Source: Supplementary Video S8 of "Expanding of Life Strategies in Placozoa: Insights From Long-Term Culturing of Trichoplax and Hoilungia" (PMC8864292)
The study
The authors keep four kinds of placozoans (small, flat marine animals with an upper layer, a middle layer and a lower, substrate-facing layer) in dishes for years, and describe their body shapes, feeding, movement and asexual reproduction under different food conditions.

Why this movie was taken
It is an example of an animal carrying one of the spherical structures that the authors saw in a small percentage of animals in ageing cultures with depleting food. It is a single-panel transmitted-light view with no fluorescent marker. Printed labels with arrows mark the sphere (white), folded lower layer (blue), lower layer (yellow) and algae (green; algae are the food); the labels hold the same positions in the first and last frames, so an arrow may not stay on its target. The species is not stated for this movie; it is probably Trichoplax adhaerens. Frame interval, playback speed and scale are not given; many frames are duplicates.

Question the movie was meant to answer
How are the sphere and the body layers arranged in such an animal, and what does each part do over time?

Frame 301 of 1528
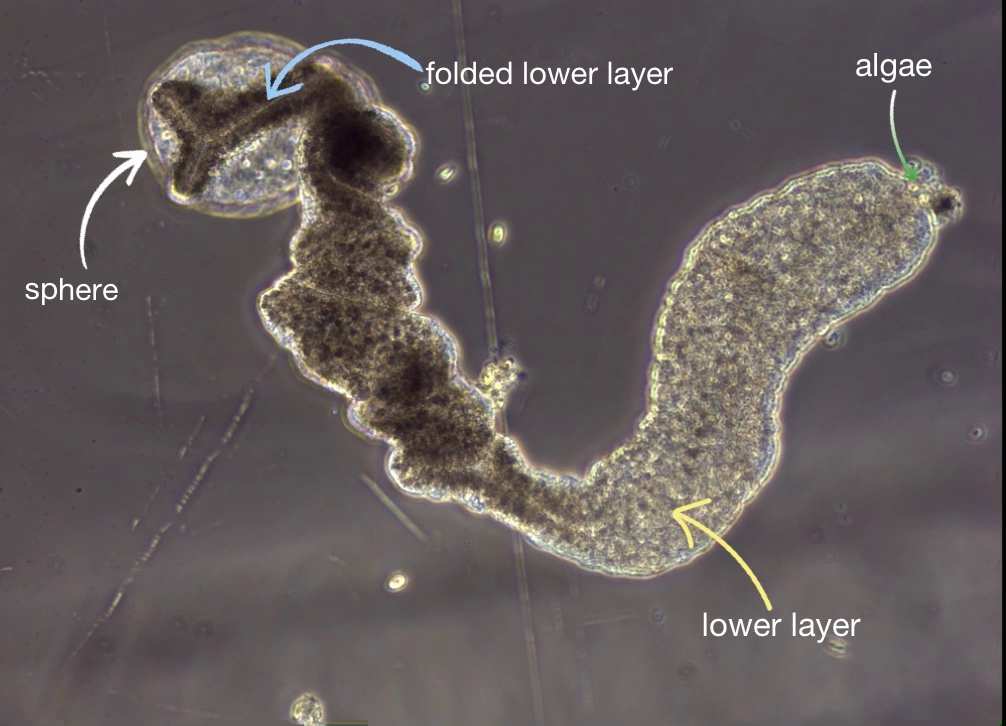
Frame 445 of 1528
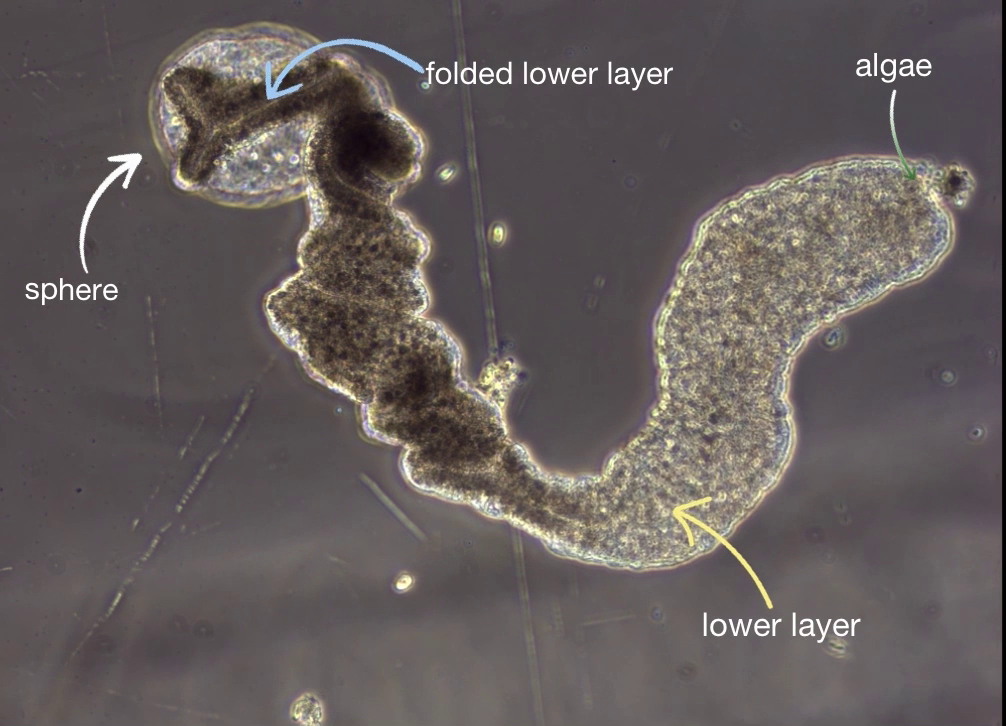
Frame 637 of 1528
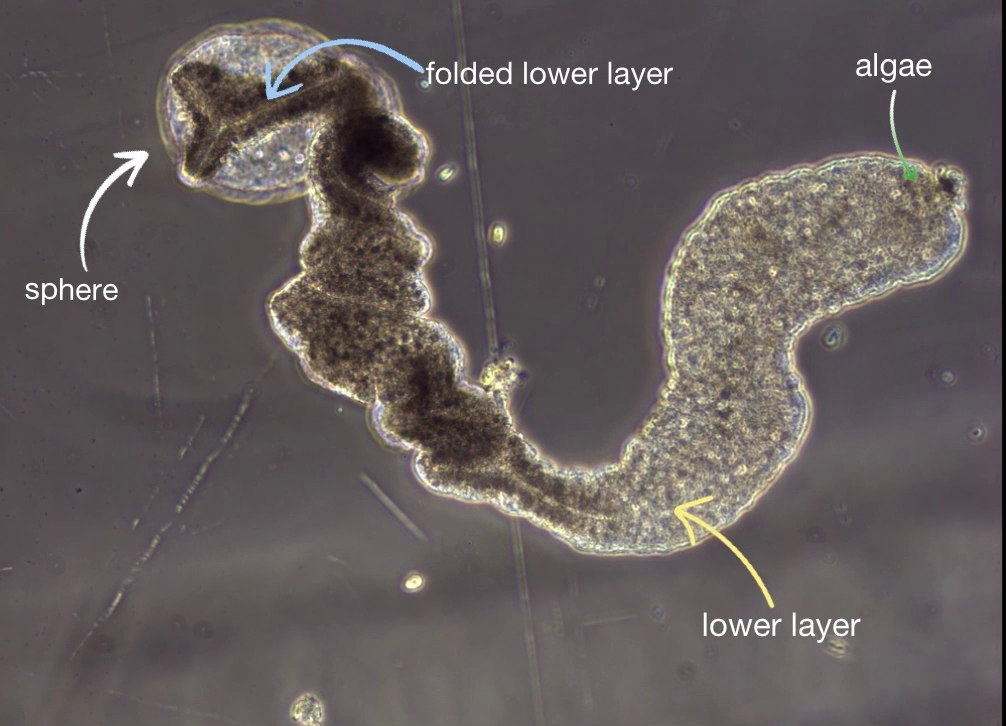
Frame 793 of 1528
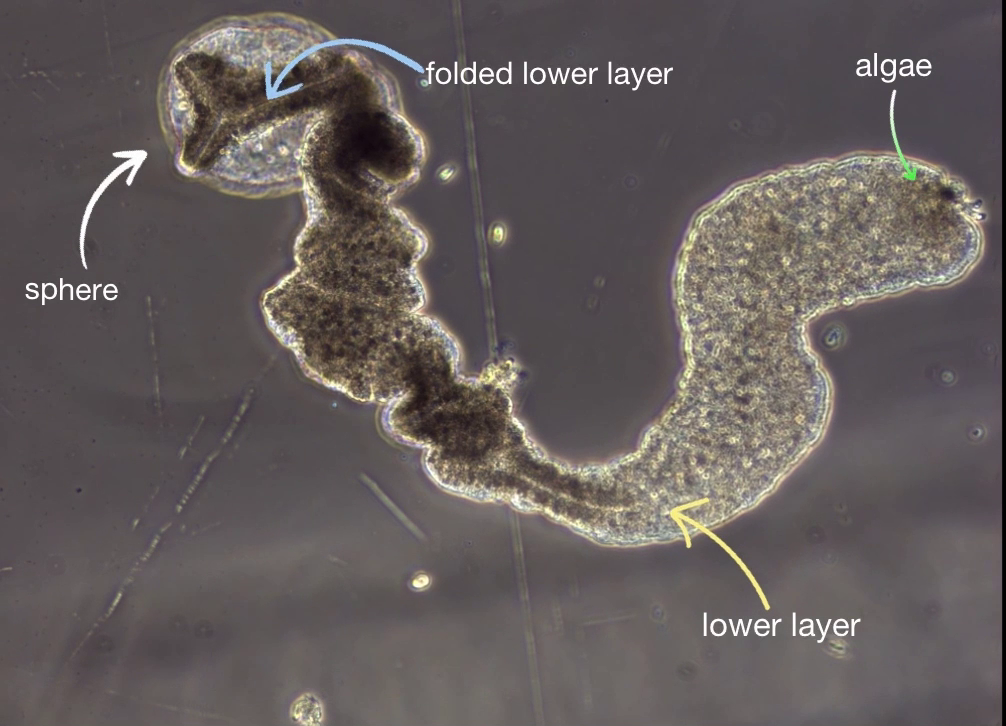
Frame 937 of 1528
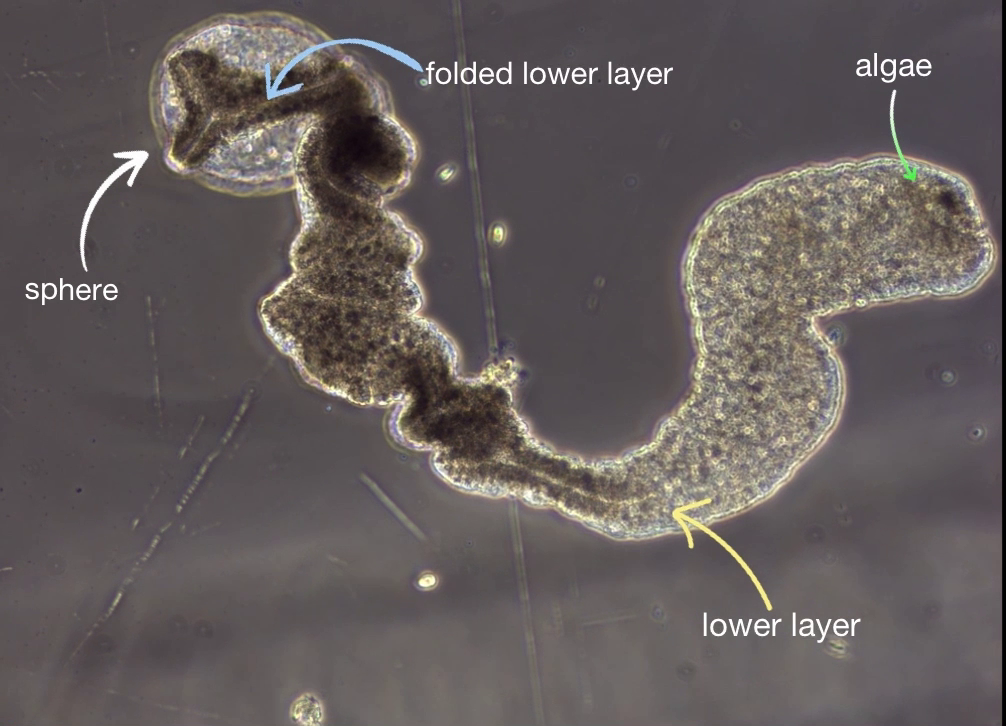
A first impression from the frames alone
The folded middle may pivot on a fixed debris clump, so the neck's backward drift could be leverage rather than active opposition. Seen: the clump stays almost fixed beside the scratch. The advancing fold reaches it by about frames 262-301, then presses on it and overlaps its near side. The dark narrow waist later forms beside it. After contact, tissue on the limb side keeps moving forward, while the earlier notes record the upper folds and neck drifting slightly the other way. Inference: a stiff folded rod pulled at one end and caught near its middle would swing its other end backward. This needs no rear ciliary drive or recoil, and the notes did not consider it. It would also place the waist at a snag.

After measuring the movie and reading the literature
Folded rear's backward motion needs no debris pivot
A long placozoan carrying a hollow sphere bumps its folded middle against a stuck clump of debris, but its folds had already slid backward and sheared before the contact, so the clump cannot be the lever behind all of the backward drift, although it may briefly hold one flank later on.

What cannot be shown comes first. This is one animal meeting one clump in one movie, there is no version without the clump, and cilia and forces are invisible. The cause of any motion is therefore inferred.

The animal is a ribbon. A flat limb glides right toward algae and a dark folded rear ends in a hollow sphere. The first reader proposed that the folded middle catches on stuck debris and levers the rear backward.

The contact is real. Background marks hold still and the clump moves only about 1.5-3 px. The fold touches it at about frames 232-256 and later wraps its near side. The waist beside it narrows from 135 to 79 px, only after contact.

Leverage fails as a general explanation. The upper folds (54 tracked points) had slid 5.4 px backward before contact, and for about 290 frames after it they went forward. When backward drift returned in 529-793 they translated, and a clump pivot fitted no better than no motion (7.6 versus 7.7 px). Over 529-1129 the fitted centre lies about 365 px away, and the neck turns opposite to the folds, so this is not one stiff rod.

A later stretch is more favourable. In 2 of 10 windows, spanning 793-1129, the rotation centre falls 70-90 px from the clump and the slowest tissue lies beside it. A clump pivot leaves 3.4 of 13.7 px, but translation (2.4) and a free centre (1.4) do better. I then asked whether the clump-side flank lags the far flank only once it touches. It does not: the lag was already 4.4 and 5.5 px per 100 frames in both pre-contact windows. It rose to 9.9 and 7.8 in 529-793, but there the flank was itself moving backward, not held; in 793-1129 it was 6.7 and 5.6. That result lowered my confidence in a catch.

A contact-free comparison agrees. In Video10 the sphere-bearing half of one folded animal turned up to 22-27 degrees without touching the debris in view, though the body deforms and the fit is coarse.

My reading, inferred, is a soft rear that moves and shears on its own, with the clump as a possible secondary stop late on. Gripping or feeding on the clump stays open.

The source paper reports none of this. Its supplementary picture shows the same animal off the clump, already folded. Reversals, turning and folding on clean glass are published (PMC4558020), as are elastically coupled self-propelled regions (PMC10089153). What is left is a minor caution that debris may affect the late waist in this movie. A clean dish would settle it.

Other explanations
1. Pivot on the clump explains the whole backward drift: about 5%. Against: pre-contact backward motion, forward motion after contact, translation in 529-793, far rotation centre in 529-1129, opposite neck rotation.
2. Local catch on the clump is a main cause of the frames 793-1129 sideways swing: about 30%. For: clump pivot leaves 3.4 of 13.7 px; centre 70-90 px away; vertical displacement falls from +12 at x=340 to +2 at x=460. Against: translation (2.4) and free rigid (1.4) fit better; the flank lag there (5.6-6.7) is hardly above its pre-contact value (4.4-5.5).
3. Feeding or gripping on the clump: about 15%, can coexist. For: tissue just below moves 10-20 px up toward it in 529-781 and wraps it. Against: clump identity unknown and it does not visibly shrink; similar rearward flank motion occurred before contact.
4. Stage drift or cut: rejected.

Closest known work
Nearest, opened: PMC4558020. Trichoplax on glass glides, rotates in place with reversals, changes shape and folds, and forms deep ventral folds when feeding. Same: folding, reversal, turning without an obstacle. Differs: no sphere, no snag. Left as new: only a single description of a folded animal meeting a stuck clump, with a later waist beside it.
PMC10089153, opened: sheet modelled as elastically coupled self-propelled units; ordered, rotating or disordered motion. Same: parts of one animal can move differently. Differs: no obstacle.
PMC6737977, opened: mucus adhesion and traction; folded animals rotate while reattaching. Differs: no debris.
PMC10133484, not opened, search abstract only: slow oscillations of locomotion.
No paper found on a placozoan snagged on debris; the search covers open papers only.

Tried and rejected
Stage drift and a loose clump. Misplaced first points, discarded. Single rigid pivot at the clump. My own first conclusion that the flank was caught throughout 529-1129: weakened after the flank test, because the lag precedes contact and the flank moves backward in 529-793. Slip event as proof of release: only about 2 versus 1 px per 12 frames at 1204-1228. A loose particle drifting about 67 px right from frame 1: not explained, perhaps mucus or flow. Tracks with large forward-backward error were not used.

